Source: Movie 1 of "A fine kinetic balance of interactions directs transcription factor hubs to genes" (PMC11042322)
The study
The authors use live light-sheet imaging, single-molecule tracking and genomics in early Drosophila embryos to ask how the transcription factor Zelda forms local high-concentration accumulations ("hubs") in nuclei, and how these are targeted to genes.

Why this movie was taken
To compare wild-type and mutant Zelda, each fused to mNeonGreen (shown in gray), during interphase of nuclear cycle 13. Five panels, left to right: ZLD (wild type); ZF5/+ (heterozygous) and ZF5 (homozygous), with two zinc-binding cysteines of the fifth zinc finger changed to serines, in the DNA binding domain; ΔIDR/+ (heterozygous), keeping only the DNA binding domain; ZF1–6/+ (heterozygous), all six zinc fingers scrambled. Heterozygotes also carry wild-type Zelda. Volumetric lattice light-sheet data. Clock 0:00 to 1:42, units not printed, probably min:s. Scale bar 5 µm. Contrast is adjusted in the related figure, and probably here, so brightness may not be comparable between panels.

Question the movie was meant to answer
How is each form of Zelda distributed within nuclei, and how does that distribution behave over time?

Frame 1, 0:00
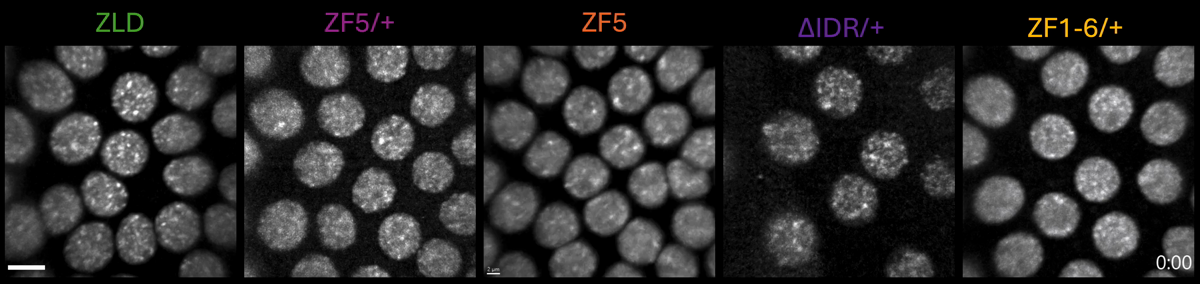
These nuclei share one cytoplasm in the syncytial Drosophila embryo. At nuclear cycle 13, between two rapid divisions, they have only minutes to transcribe as the zygotic genome awakens. Maternally supplied Zelda is a pioneer factor: its C-terminal zinc fingers recognise CAGGTAG-like motifs and help open chromatin, while long disordered regions support activation and are thought to promote clustering. In earlier work, individual molecules bound for only seconds, yet hubs concentrated Zelda locally (PMC6307861). The mutants ask whether DNA binding or the disordered regions build and position these hubs.

All five forms are already imported, filling rounded interphase nuclei against dark cytoplasm. Wild-type Zelda gathers into many small puncta above a diffuse nuclear pool. ZF5/+ looks finely granular. Homozygous ZF5 is smoother with a few prominent foci, suggesting that damaging one finger redistributes Zelda rather than abolishing accumulation, but this panel opens on the last image of its own series, so it does not show the starting state. ΔIDR protein still forms puncta, so the DNA-binding domain may suffice for some enrichment, although this panel is noisy. Scrambled ZF1–6 protein is not uniform either: it shows mottled patches, some near the nuclear edge, and darker areas. Wild-type Zelda in these heterozygotes could recruit mutant protein, or the mottling may reflect chromatin-excluded space; one frame cannot distinguish these or show hub lifetime.

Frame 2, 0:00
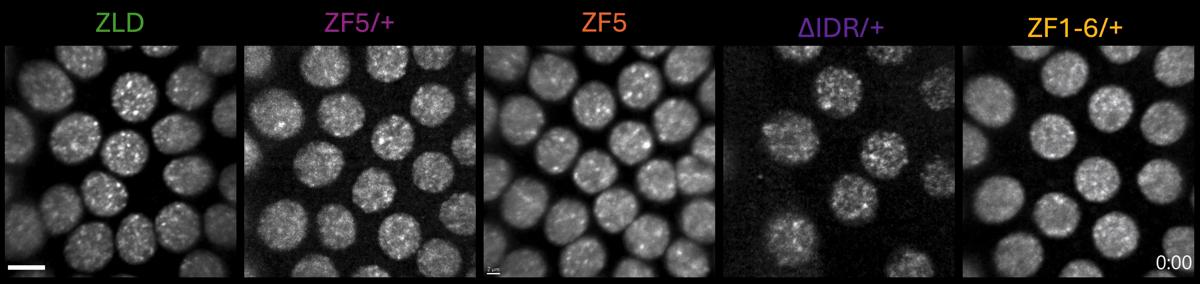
Homozygous ZF5 Zelda now appears in its true starting state, gathered into several bright, compact foci per nucleus above a smooth pool, many of them near the nuclear edge. The mutant protein can therefore still concentrate strongly at particular sites, perhaps chromatin it can still bind through its remaining fingers or through partners.

The change from the previous frame is not a biological step. That image came from the end of this panel's series, so the apparent brightening, the loss of streaks and the joint shift of all the nuclei cannot be read as fast rearrangement. Several nuclei nevertheless carry foci at the same places in both images, including one near a nuclear edge and a pair at opposite ends of another nucleus, so these sites are occupied at widely separated times. Persistent sites need not mean persistent molecules: Zelda could exchange rapidly at each one. The other four genotypes are unchanged, so hub rates cannot yet be compared.

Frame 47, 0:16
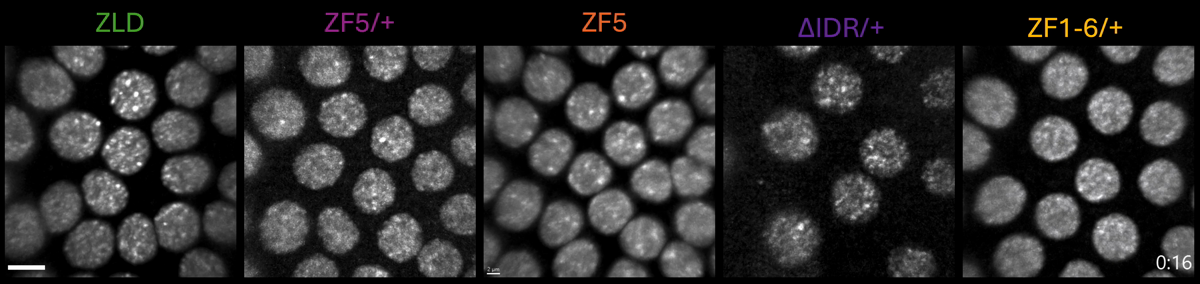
Homozygous ZF5 Zelda shows that its accumulations hold their places while their strength varies. The bright focus at one nucleus's edge is clear through 0:05 and weaker by 0:11 and 0:16. In a neighbouring nucleus, paired foci at opposite ends both remain, each somewhat dimmer, and another nucleus keeps its bright edge focus throughout. A further nucleus gains a strong focus near its edge at 0:16. The mutant protein probably keeps exchanging at preferred chromatin sites, although foci crossing the imaged plane would also vary in brightness.

Wild-type Zelda keeps many puncta in each nucleus. Its largest foci hold their places, including one at a nuclear edge, while smaller spots change. ΔIDR protein has a lasting site too: one nucleus keeps an enrichment near its edge in every image, over a fine pattern that shifts. Scrambled ZF1–6 protein stays finely mottled with few strong foci, consistent with DNA binding contributing to prominent accumulation. The nuclei stay rounded, with protein retained inside, as expected in interphase. The ZF1–6 panel repeats its 0:11 image at 0:16, so exact lifetimes remain uncertain.

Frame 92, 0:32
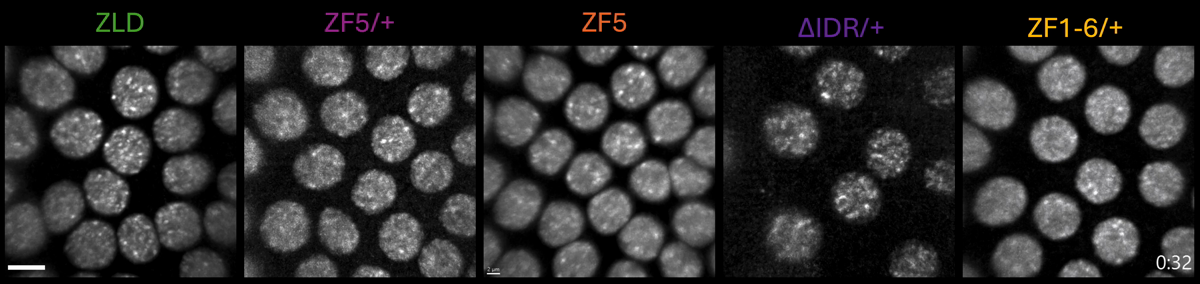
ΔIDR Zelda, reduced to its DNA-binding domain, combines a lasting site of enrichment with a shifting fine pattern. In one nucleus, the accumulation near the edge that was there from the start brightens into a compact focus at 0:27 and dims again by 0:32, while a focus in the opposite half flickers. A neighbouring nucleus keeps enrichment in one region as it changes from a cluster to an arc, then a short rod, and another keeps a focus on one side throughout.

Lasting, elongated sites fit protein exchanging along a moving stretch of chromatin, perhaps one dense in binding motifs, better than freely drifting clumps. This supports a role for DNA binding in positioning enrichment, although untagged wild-type Zelda may help and chromatin turning through the plane could alter these shapes.

Wild-type Zelda stays richly punctate and homozygous ZF5 keeps sparse foci in a smooth pool. ZF5/+ is mostly granular, but one nucleus holds an interior focus in the same place in every image. ZF1–6 remains mostly mottled, with a pair of brighter foci in one nucleus by 0:27. All nuclei still look interphase.

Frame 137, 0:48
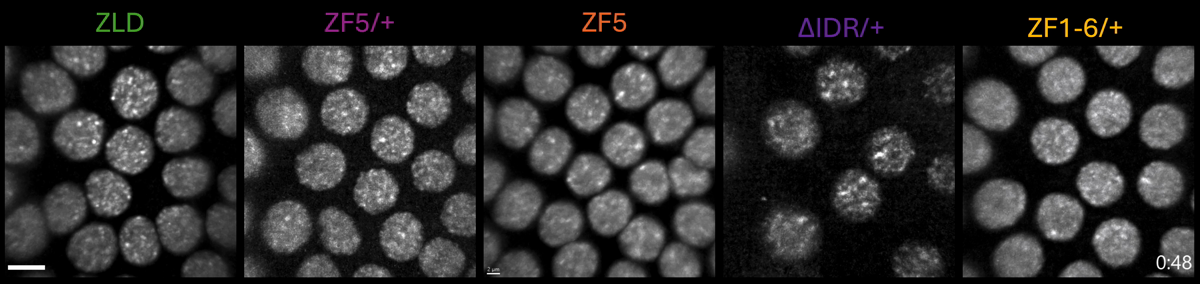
Scrambled ZF1–6 Zelda, which keeps its disordered regions but should not recognise its DNA motifs, does make bright foci, but most do not stay put. In one nucleus, two foci near an edge at 0:32 are gone by 0:37, when a different pair marks the opposite half; by 0:43 that pair has vanished too. Its neighbour loses an edge focus as another appears elsewhere, then returns to mottling. In a lower nucleus, a faint streak at 0:37 precedes a bright focus at the same edge at 0:43, so a few places may be favoured for longer.

Probably the disordered regions, or partnership with untagged wild-type Zelda, allow brief clustering, while DNA binding is needed to hold a cluster at one place. Foci crossing the imaged plane remain an alternative. This panel repeats one image from 0:43 to 0:48, so the lifetime of that edge focus is not yet measured.

ΔIDR protein again shows bright, elongated enrichments in two nuclei, both at places already enriched earlier, while wild-type Zelda stays densely punctate and homozygous ZF5 keeps sparse foci at lasting sites. No nucleus shows signs of entering mitosis.

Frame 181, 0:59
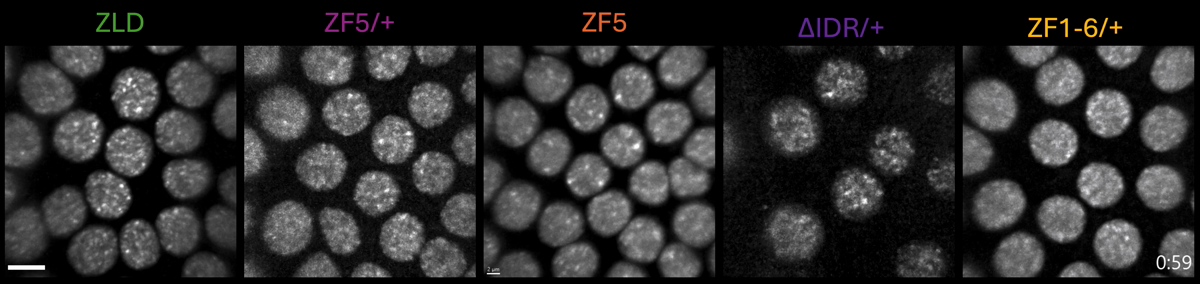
Scrambled ZF1–6 Zelda loses its brightest accumulation: the edge focus seen at 0:43 is gone by 0:54, leaving that nucleus with fine mottling. This panel's next image after 0:43 is the one shown at 0:54 and held through 0:59, so the bright focus appears in only one distinct image. A neighbouring nucleus meanwhile gains small edge foci, and another has brighter patches along its rim. This supports brief clustering without a stable DNA anchor, although nuclei turning through the plane could contribute.

ΔIDR protein shows fluctuating strength at lasting sites. One nucleus loses its bright elongated enrichment by 0:54. In another, the edge focus that has been present since the start, dim at 0:48, brightens again in place by 0:54 and 0:59. A third keeps its enrichment near an edge through 0:54, then dims at 0:59. The DNA-binding domain can therefore mark lasting sites whose occupancy probably rises and falls, though chromatin moving out of plane would look similar.

Homozygous ZF5 keeps sparse foci in a smooth pool, several of them in the same places and brighter by 0:59, while wild-type Zelda stays densely punctate. The nuclei remain in interphase.

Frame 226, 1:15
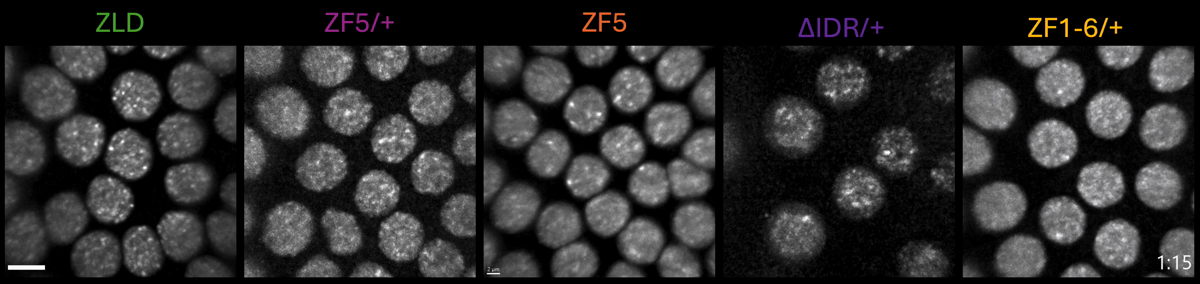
Wild-type Zelda shows two timescales within the same nucleus: a few edge hubs last while the finer interior pattern keeps reorganising. One nucleus retains the bright focus near its edge that it has carried since the first images, and its neighbour shows another, more variable one on the facing edge. Between them and the nuclear interior, many smaller puncta change from image to image, and a lower nucleus shows a strong edge focus in a single image that is gone in the next. Some wild-type hubs are therefore probably anchored on chromatin while molecules exchange through them, and others are brief or move out of plane.

ΔIDR protein forms a bright rod in one nucleus by 1:04, close to where that nucleus lost its enrichment at 0:54. It weakens at 1:10 and is a compact focus there at 1:15. This fits fluctuating occupancy, or chromatin turning, at a site marked by the DNA-binding domain. Homozygous ZF5 still makes sparse edge foci, while ZF1–6 stays finely mottled. Nuclei remain in interphase.

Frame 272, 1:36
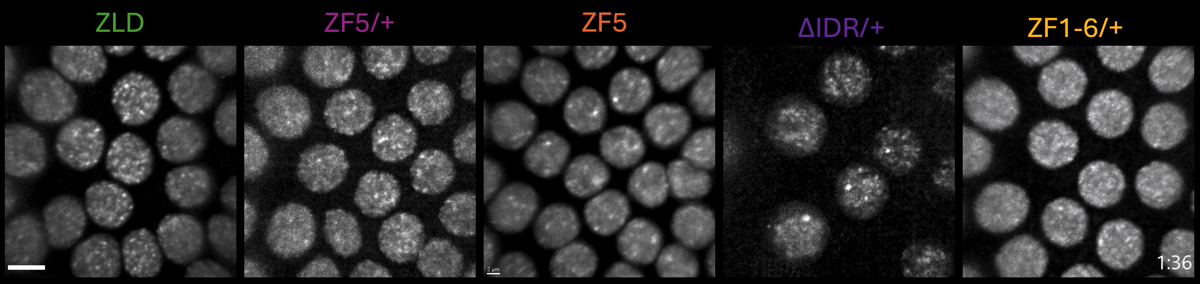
Homozygous ZF5 Zelda gives a clear sign of repeated enrichment at particular nuclear sites. One nucleus keeps an edge focus from 1:15 to 1:36 as it rounds from an elongated patch into a compact spot, and its neighbour keeps a focus on one side while losing another on the opposite edge by 1:20. In a third nucleus, an upper focus weakens at 1:20 and 1:26, then returns in nearly the same position and is bright by 1:36. The damaged DNA-binding domain, or its remaining fingers and partners, probably still favours certain chromatin, with occupancy rising and falling. Chromatin tilting through the plane could also make a site dim and return.

ΔIDR protein also returns to its sites. One nucleus dims at its favoured place by 1:31 and is bright there again at 1:36, a lower nucleus regains its edge focus at 1:36, and another shows a new bright focus at 1:36. Scrambled ZF1–6 protein contrasts with this: a lower nucleus shows three bright foci at 1:20, and by 1:26 only a diffuse patch marks one of the three places, again suggesting clustering without a firm anchor. Wild-type Zelda stays densely punctate, and nuclei remain in interphase.

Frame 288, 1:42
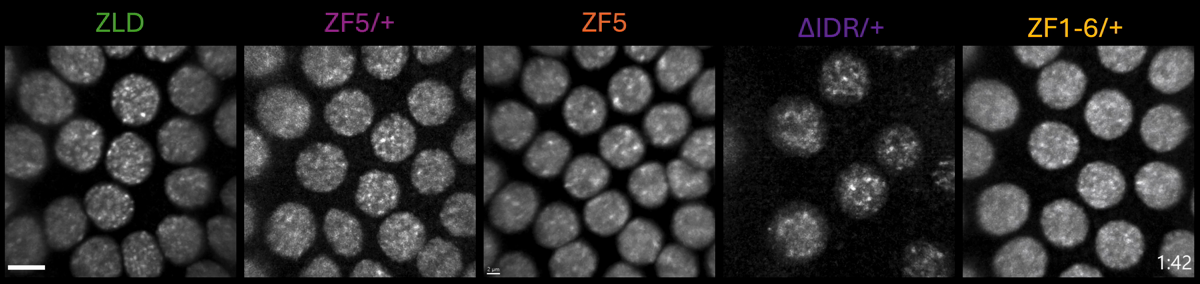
Homozygous ZF5 Zelda keeps most of its enriched sites through the last interval while the shape and strength of each one change. A focus at one nucleus's edge, compact at 1:36, spreads into a short patch along the rim. Its neighbour's elongated focus shrinks to a dimmer spot in nearly the same place, and a central nucleus's branching enrichment resolves into several separate foci. Reversible changes at retained positions fit fluctuating occupancy on flexing chromatin better than progressive condensation, though tilting through the plane could contribute.

ΔIDR protein dims at two of the foci seen at 1:36, but the newest one stays in place. Wild-type Zelda remains densely punctate. ZF1–6 is mostly finely mottled, although one nucleus again shows a small focus near the edge that was bright at 0:43.

Over the whole movie, wild-type, ZF5/+ and ZF1–6 nuclei widened by about 4–6%, as nuclei do while importing protein in interphase, but homozygous ZF5 nuclei did not. The panels may therefore show different moments of interphase.

Overall, the movie suggests that DNA binding shapes where Zelda accumulates and helps hold it there. Wild-type Zelda in the heterozygotes, and the lack of a chromatin marker, leave target identity and each domain's independent role unresolved. Nuclei remain in interphase.

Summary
Zelda fills interphase nuclei of the syncytial embryo, binds DNA motifs through its zinc fingers, and gathers locally above a diffuse nuclear pool. From 0:00 to 1:42, all five forms stayed nuclear and uneven, with no sign of mitosis. Wild-type Zelda kept many puncta per nucleus while the fine pattern reorganised between images, and at least one edge hub lasted the whole movie. ZF5/+ stayed mostly finely granular, with an occasional lasting focus. Homozygous ZF5 protein formed a smoother pool with sparse foci, several holding the same nuclear position from 0:00 to 1:42 while their strength varied. ΔIDR protein made patches, rods and foci, some lasting about a minute (0:00 to 0:59) or dimming and returning in place (0:32 to 1:36). ZF1–6 protein was mostly finely mottled, with brief foci around 0:27 to 0:48 and at 1:20. Probably DNA binding positions and retains accumulations, while disordered regions or wild-type partners support clustering. Molecules may exchange rapidly within a lasting focus, as single-molecule work found binding of only seconds (PMC6307861), but this movie cannot resolve that.

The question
The movie answers partly. For distribution, wild-type Zelda is richly punctate, ZF5/+ finely granular, homozygous ZF5 smooth with sparse foci, ΔIDR patchy over a weak, noisy pool, and ZF1–6 mostly fine mottling. For behaviour over time, bright interior foci kept, after about 11 s, roughly 85% of their contrast above chance in homozygous ZF5, 75% in wild type, 70% in ΔIDR, half in ZF5/+ (limited by noise) and a third in ZF1–6. After about 54 s, homozygous ZF5 still kept about two thirds, and the others about 30–40%. So ZF1–6 foci are the least anchored, and one damaged finger leaves strongly anchored sites. Limits are repeated images in the ZF1–6 panel, an out-of-order first image in the homozygous ZF5 panel, roughly five-second sampling, motion through the plane, contrast adjustment, and wild-type Zelda in heterozygotes. The panels may also differ in interphase age: wild-type, ZF5/+ and ZF1–6 nuclei widened by 4–6% but homozygous ZF5 nuclei did not, and in longer movies of wild type and homozygous ZF5 the foci weaken as interphase proceeds. Binding and target genes are not shown.

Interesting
1. Homozygous ZF5 protein often has only a few strong foci per nucleus, many near the edge, and several persist from 0:00 to 1:42. It may collect at a few repetitive or heterochromatic regions, or at nuclear bodies such as the histone locus body. The pattern is fairly sure; the identity is a guess. Co-imaging HP1, satellite DNA or histone locus markers in 3D would test it.

2. ZF5/+ nuclei mostly lack the sparse-focus pattern of homozygotes, but one holds an interior focus in nearly the same place in most images from 0:00 to 1:42. Wild-type Zelda may open sites for the mutant or recruit it, or mutant dose may matter. Confidence is moderate because this panel is noisier. Tagging the two forms differently, matching dose and acutely degrading the wild-type form would separate these.

3. ΔIDR nuclei lie about 9 µm apart, against roughly 6–8 µm in the other panels. In longer movies of wild type and homozygous ZF5, spacing is about 9–11 µm one cycle earlier and 7–7.5 µm in nuclear cycle 13. Embryo region, nuclei lost from the surface, a different cycle or a genotype effect could explain this. One field each gives low confidence in any cause, and the homozygous ZF5 panel carries its own scale bar, about 10% different. Counting nuclei in staged, position-matched embryos with a histone marker would test it.

